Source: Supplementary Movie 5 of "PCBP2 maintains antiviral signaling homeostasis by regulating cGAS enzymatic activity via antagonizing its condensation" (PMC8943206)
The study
The authors study cGAS, a sensor of DNA in the cytosol that makes the messenger cGAMP and is already known to form liquid-like droplets with DNA. They ask how the protein PCBP2 relates to cGAS and its condensation, using cells and purified proteins.

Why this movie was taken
It is one of three matched test-tube movies, with no cells, that differ only in the red protein: mCherry alone, mCherry fused to full-length PCBP2, or, here, mCherry fused to PCBP2 lacking its KH3 domain (label "mCherry-P2-ΔKH3"). Recombinant proteins made in E. coli, 5 µM GFP-cGAS and 2 µM mCherry-PCBP2-ΔKH3, were mixed with 2.5 µM HSV120, an unlabelled 120-base DNA, at room temperature. Green shows cGAS; red shows the truncated PCBP2. Confocal imaging. Top left: red; top right: green; bottom left: merge; bottom right: empty. Recording began immediately after mixing, about every 5 s; the printed clock runs from 0:00 to 5:28 (min:s). Scale bar 10 µm.

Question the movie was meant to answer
How are cGAS and the truncated PCBP2 distributed relative to each other in the presence of DNA, and do the size, shape or number of any cGAS droplets change over about 5 min?

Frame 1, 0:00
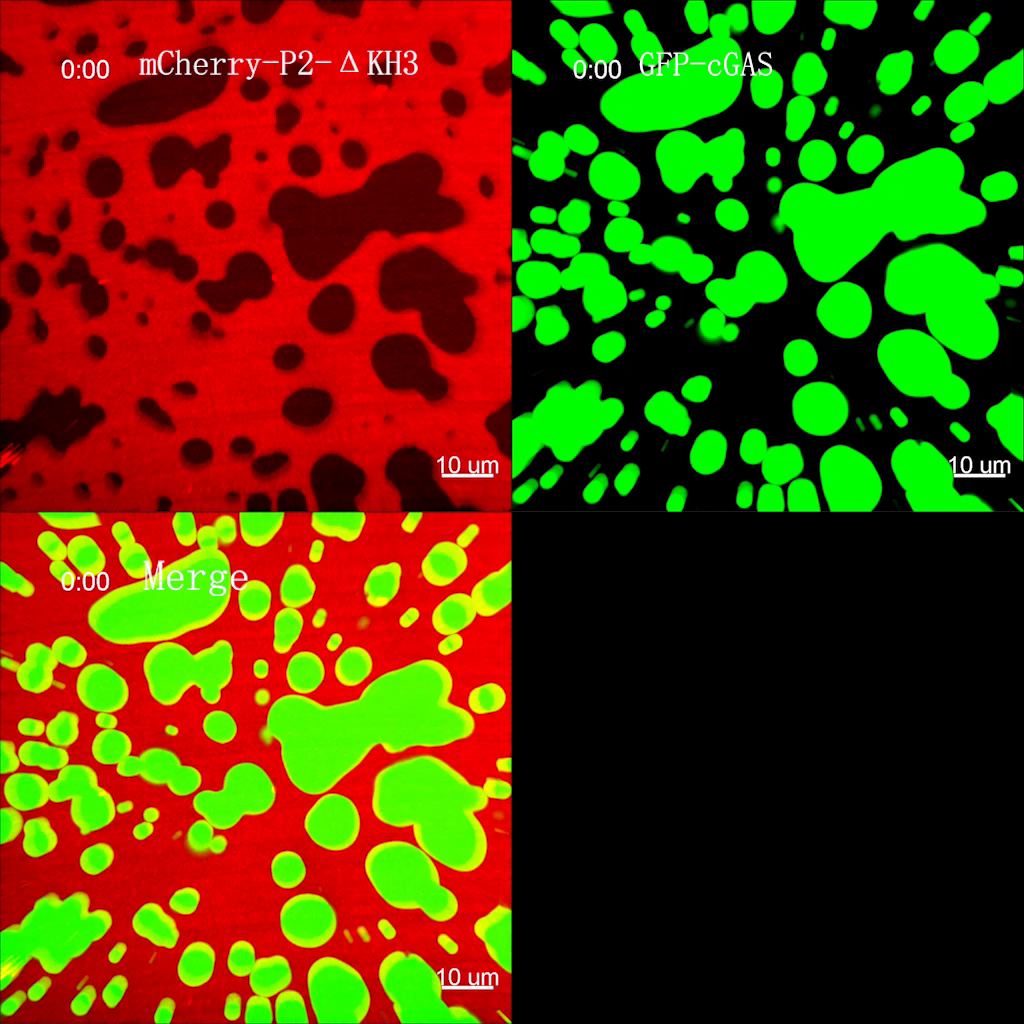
This is a cell-free system in which cGAS meets DNA. From other work, cGAS binds DNA through several positively charged surfaces and a disordered N-terminus, and one DNA can hold many cGAS molecules. These multivalent contacts drive the two to separate into a dense liquid phase, which in cells favours cGAMP production. PCBP2 is a nucleic-acid-binding protein with three KH domains; the version here lacks KH3. The test is whether it enters the cGAS–DNA phase, and whether droplets grow, fuse or shrink beside it.

Condensation is already well advanced at the first time point: GFP-cGAS fills many droplets, from about a micrometre to tens of micrometres across. Round ones suggest surface tension, while lobed and dumbbell-shaped bodies look like droplets caught partway through merging, though fusion itself is not yet seen. PCBP2-ΔKH3 stays in the surrounding solution and is depleted from the droplets, whose larger bodies match dark holes in its signal. It forms no bright shell in its own channel, so the overlapping rims in the merge are probably optical, as is the radial stretching of droplets near the field edges. GFP looks saturated, so cGAS concentration inside cannot be judged; the DNA is unlabelled, so its presence there is inferred.

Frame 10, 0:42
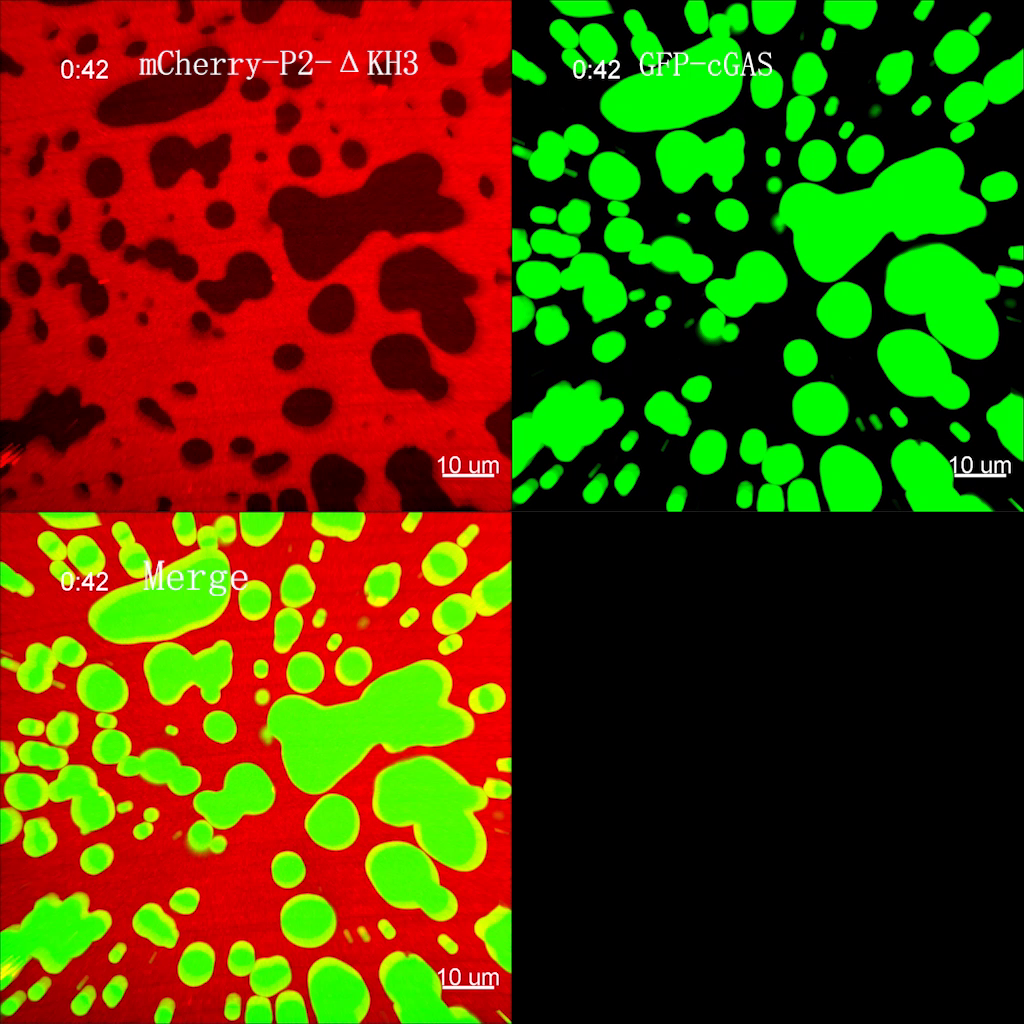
The cGAS condensates show no change over these 42 seconds: none visibly fuses, splits, grows, shrinks or rounds up, and PCBP2-ΔKH3 stays in the surrounding solution with its dark holes neither filling nor gaining a bright edge. However, even the fine grain of the PCBP2-ΔKH3 signal in the open solution repeats almost exactly from 0:00. Diffusing protein and photon noise should redraw that grain at every scan, so the display is probably still holding its first image.

The narrow waists of the joined bodies therefore cannot be used yet to say that merging is slow or arrested. A freely flowing droplet with appreciable surface tension would smooth such necks, whereas a very viscous or gel-like interior, or adhesion to the glass, would preserve them; a later, distinct view is needed to choose. The same caution applies to PCBP2-ΔKH3: stable exclusion, slow entry and slow dissolution of the condensates have not yet been tested over time. Whether KH3 matters requires the matched full-length movie.

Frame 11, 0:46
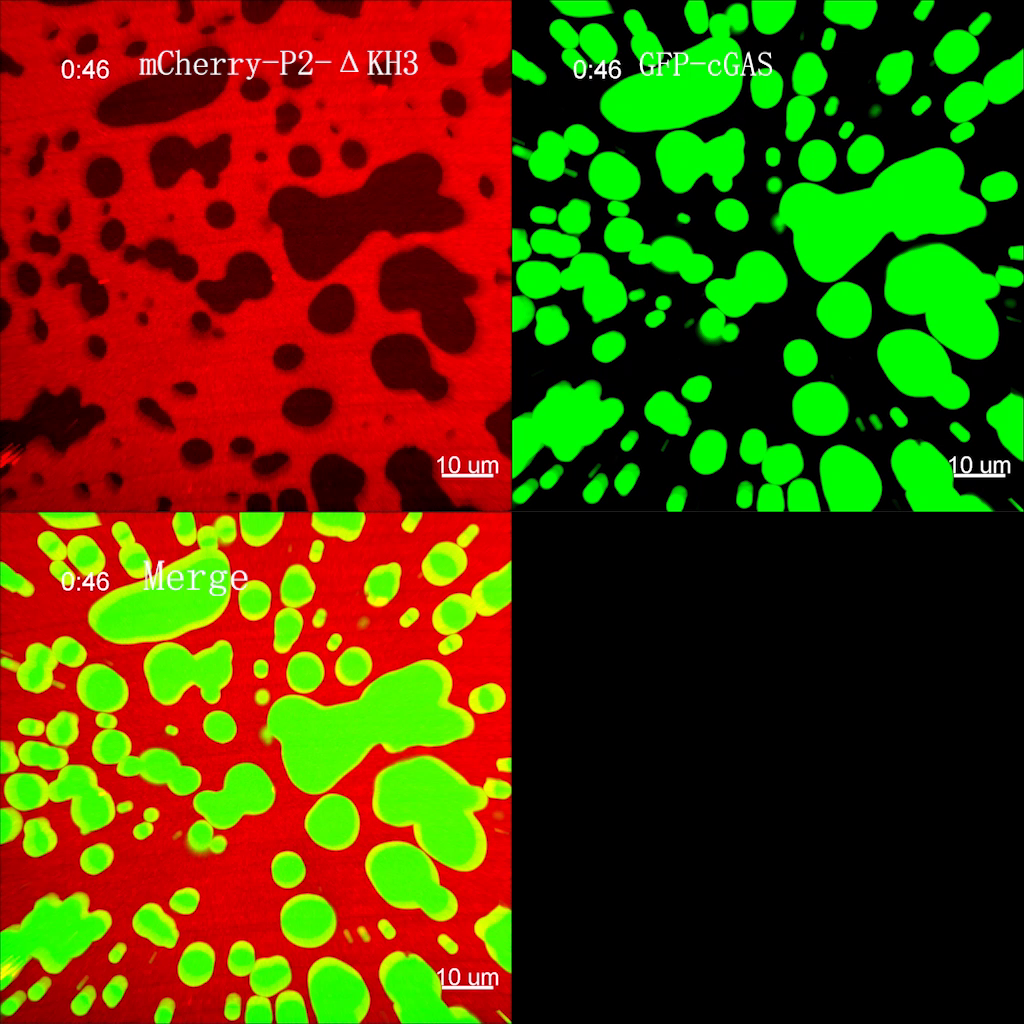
The cGAS condensates and the surrounding PCBP2-ΔKH3 did not visibly change in these four seconds: no droplet fuses, shrinks or relaxes, and the truncated protein stays outside.

A freely suspended droplet about a micrometre across should wander by a micrometre or more in this time through Brownian motion in water-like buffer, so the stillness of the smallest cGAS droplets would normally suggest that they have stuck to the glass. Here that test probably fails, because the fine grain of the PCBP2-ΔKH3 signal also repeats exactly, as expected if the first image is still being shown. Pinning to the glass therefore remains a possibility rather than a finding. The lack of fusion says little about how fluid the cGAS phase is, or whether PCBP2-ΔKH3 affects it.

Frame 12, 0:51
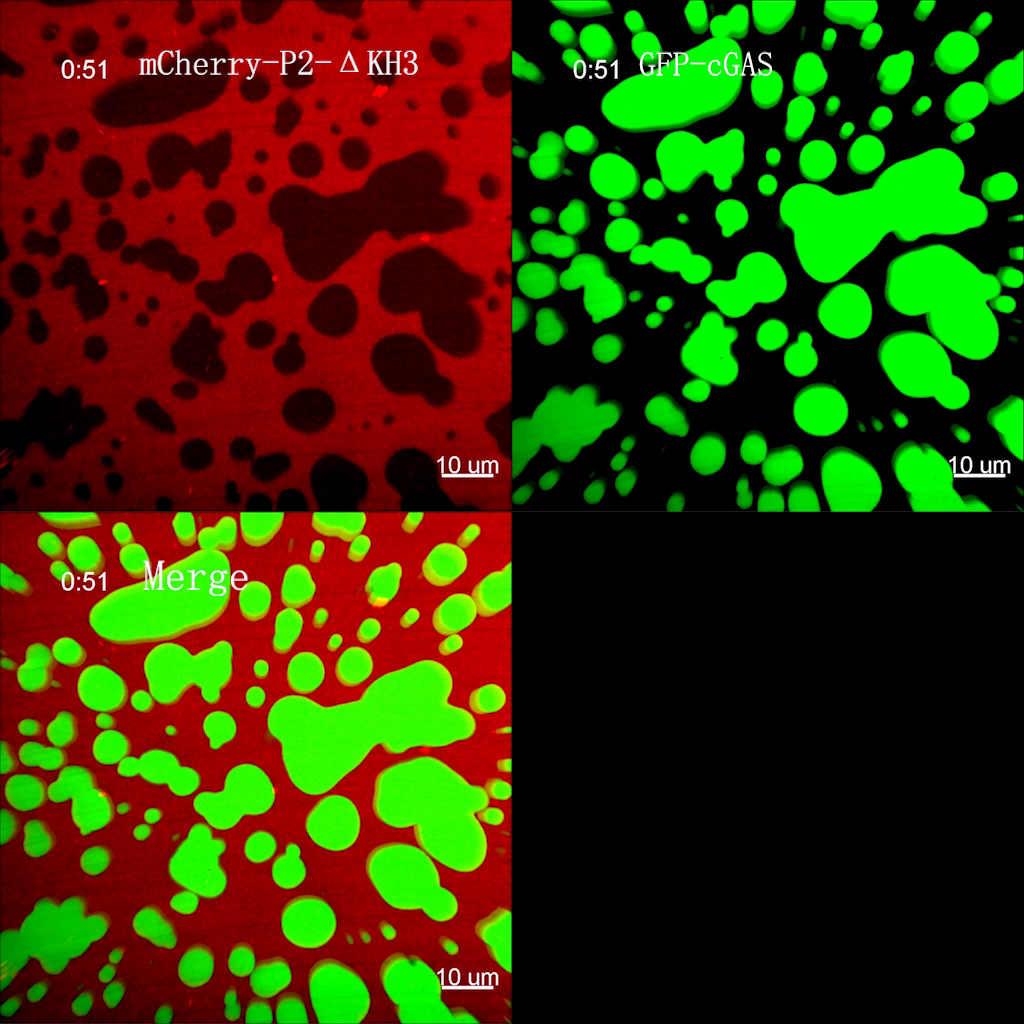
More cGAS condensate has entered the imaged plane. A lobed body roughly 13 µm long now lies where only two small, blurred droplets were visible, a separate droplet about 6 µm across has appeared beside it, smaller droplets have appeared elsewhere, and at least two existing droplets have gained small buds. The earlier images repeated one another down to their grain, so this is probably the first new view since 0:00, and the change could have taken up to about 51 seconds. Even then, so large and lobed a body more probably sank into view as preformed, clustered droplets than condensed on the spot. However, both signals dim at the same time, with cGAS fading most toward one corner, so a focus or tilt shift could also have revealed material already there. The dimming is therefore not evidence of protein loss.

The buds could be newly landed droplets beginning to merge. The older large bodies keep their main outlines, which suggests that big lobes relax slowly or are held by the glass. PCBP2-ΔKH3 is also depleted from the newly visible body. Its few bright specks, some at condensate edges, are probably small aggregates rather than a coat.

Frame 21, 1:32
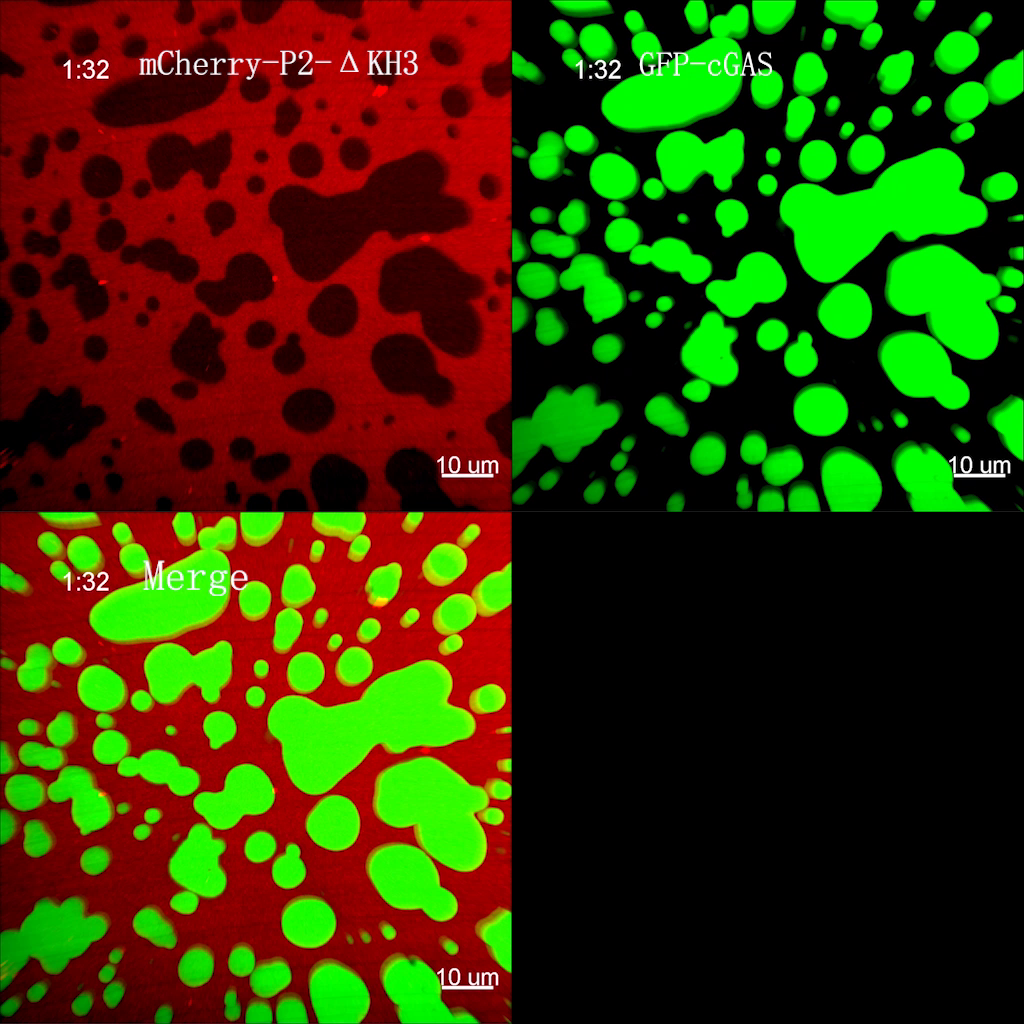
The cGAS condensates again show no change over these 41 seconds: no droplet fuses, splits, dissolves or visibly changes size. The lobed body that appeared at 0:51 keeps all its lobes, and the small buds on neighbouring droplets keep their necks. PCBP2-ΔKH3 remains in the surrounding solution, outside the cGAS phase.

The grain of the PCBP2-ΔKH3 signal has also repeated since 0:51, so this is probably one image held on display rather than a system at rest. The unrelaxed necks then cannot show that flow is slow. The absence of new arrivals cannot separate settling droplets from a single focus shift at 0:51. Nor does the persistence of small droplets beside large ones rule out ripening, in which large droplets grow at the expense of small ones. The next real update should be more telling: further arrivals without losses would favour settling, whereas a reversal would favour focus.

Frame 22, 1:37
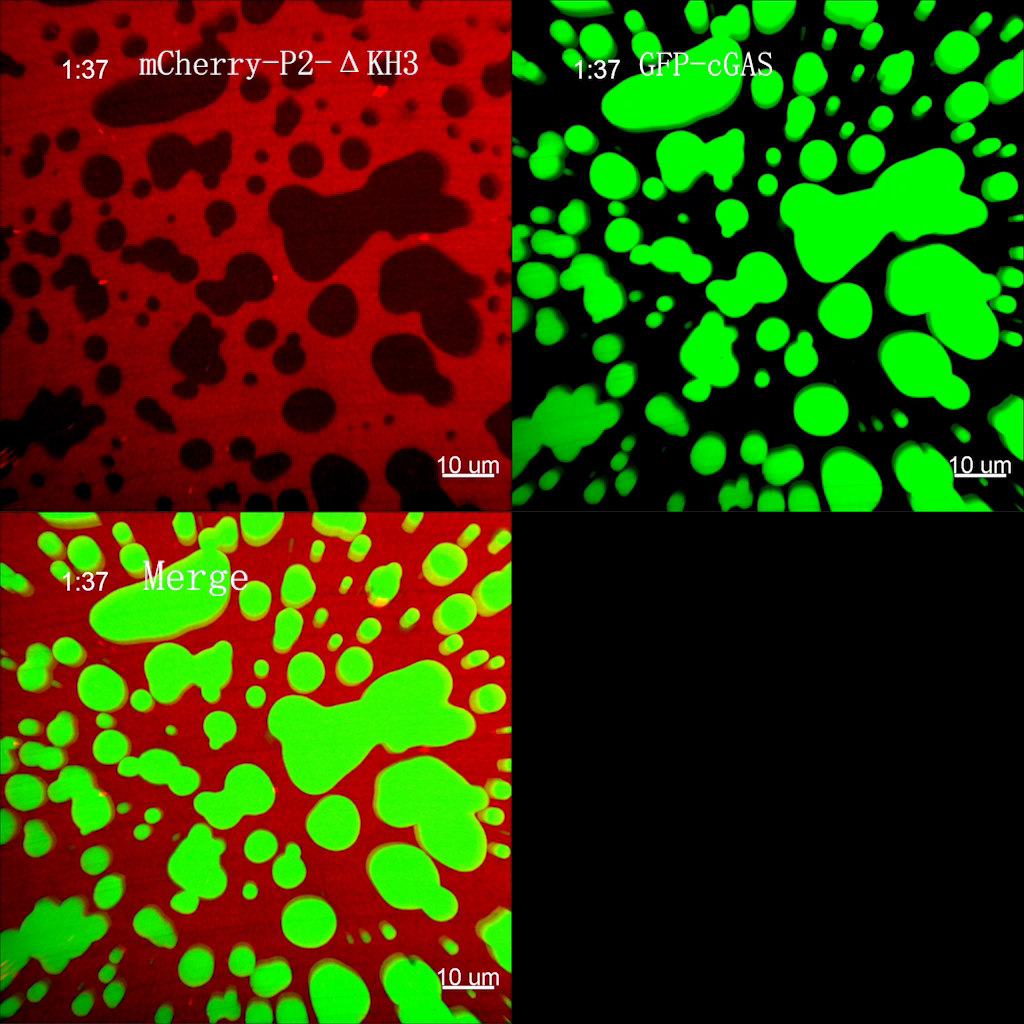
More cGAS condensate joins the imaged layer. A droplet about 6 µm across appears below an existing one, a smaller one about 3 µm across fills an empty gap in mid-field, several appear at the field edge, and a small dumbbell becomes a multi-lobed cluster. PCBP2-ΔKH3 gains matching holes where the clear mid-field droplets appear, so it is excluded from the newcomers too. Neither signal dims this time, no droplet is lost and the older outlines hold, so preformed droplets are probably settling onto the glass and sticking. Long stillness broken by sudden arrivals, with the image grain changing only at the arrivals, also means that images are probably held between updates, making rates uncertain.

One droplet that lay across a thin gap from a lobed body is now bridged to it in both channels by a neck of 3–4 µm, about two thirds to three quarters of its own width. This is the first clear sign of joining, through coalescence or a small droplet landing between them. So broad a neck within one update suggests that the cGAS phase can flow, although a distinct waist remains. Growth here comes by arrival and contact, with no visible dissolution.

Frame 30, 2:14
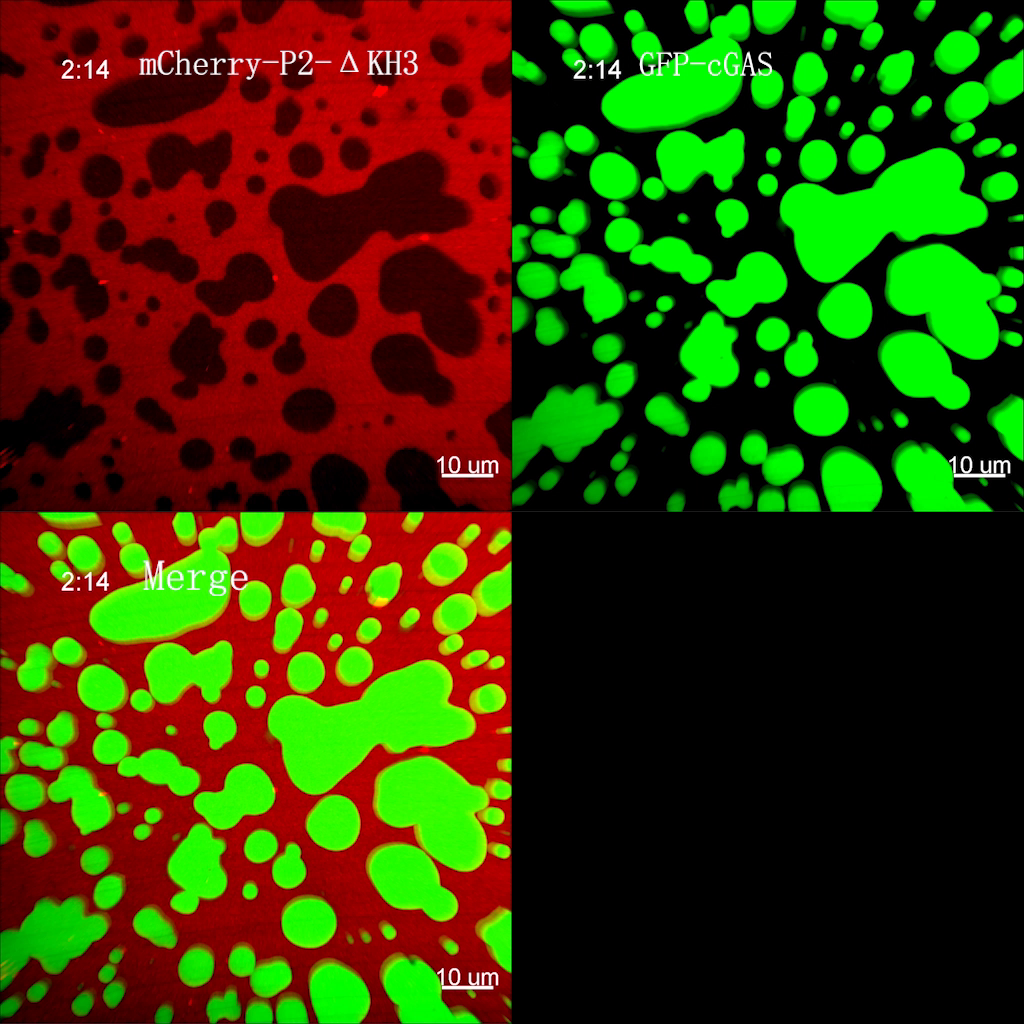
The cGAS condensates show no visible change over these 37 seconds. The droplet newly bridged to its lobed neighbour keeps its waist, and the multi-lobed cluster that formed at 1:37 has not rounded up. No droplet arrives, shrinks or ripens, and PCBP2-ΔKH3 stays in the surrounding solution without filling the holes or visibly dissolving the cGAS phase.

This stillness carries little weight. The two bursts of arrival, at 0:51 and 1:37, came 46 seconds apart, with complete rest before, between and after them. Droplets settling at random should arrive more irregularly, so the display is probably holding images between updates, and how fast the new bridge is widening cannot be judged yet. Only comparisons between updates inform on fluidity. Across both, the lobed outlines of the larger, older bodies barely changed, as expected if large lobes relax slowly or are held by the glass.

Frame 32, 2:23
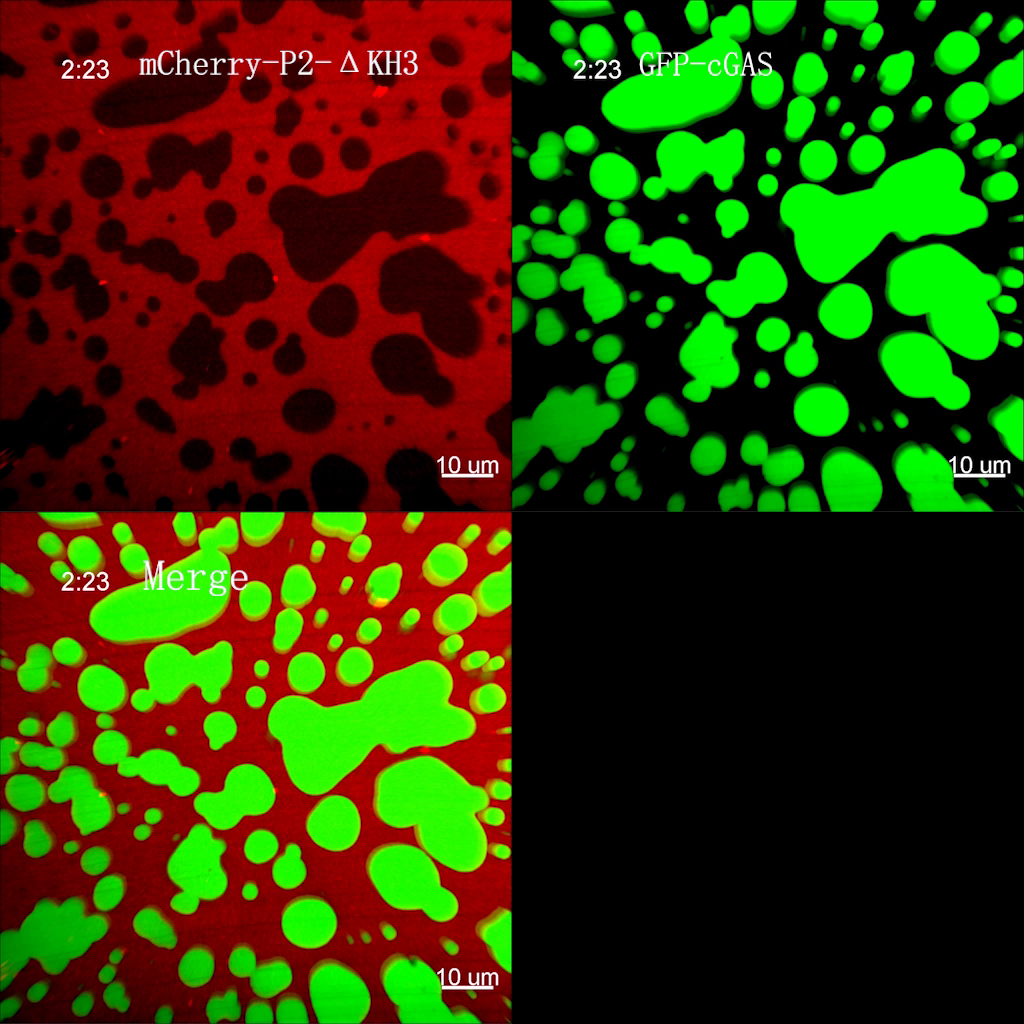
The cGAS condensates are now joining neighbours that were already in view. A small droplet, separated from a three-lobed body by a thin gap at 2:14, is connected to it by a neck of about 2.5 µm. A round droplet also now touches the end of a nearby lobed chain. The PCBP2-ΔKH3 holes join at the same places. This is clearer evidence of coalescence than the bridge at 1:37, although real fusion and close adhesion look alike at this resolution. The partners barely moved, so slight spreading or a tiny droplet landing in the gap probably closed it; isolated droplets that arrived at 0:51 and 1:37 have also widened slightly, as if spreading on the glass or sinking further into view. The bridge from 1:37 is slightly wider than before in both channels, by a few tenths of a micrometre, which points to a slow liquid rather than an arrested one.

A few small droplets also appear, so settling probably continues. PCBP2-ΔKH3 stays outside, preventing neither contact nor growth.

Changes at 0:51, 1:37 and now are 46 seconds apart, strengthening the held-image reading; these joins could have taken up to about 46 seconds.

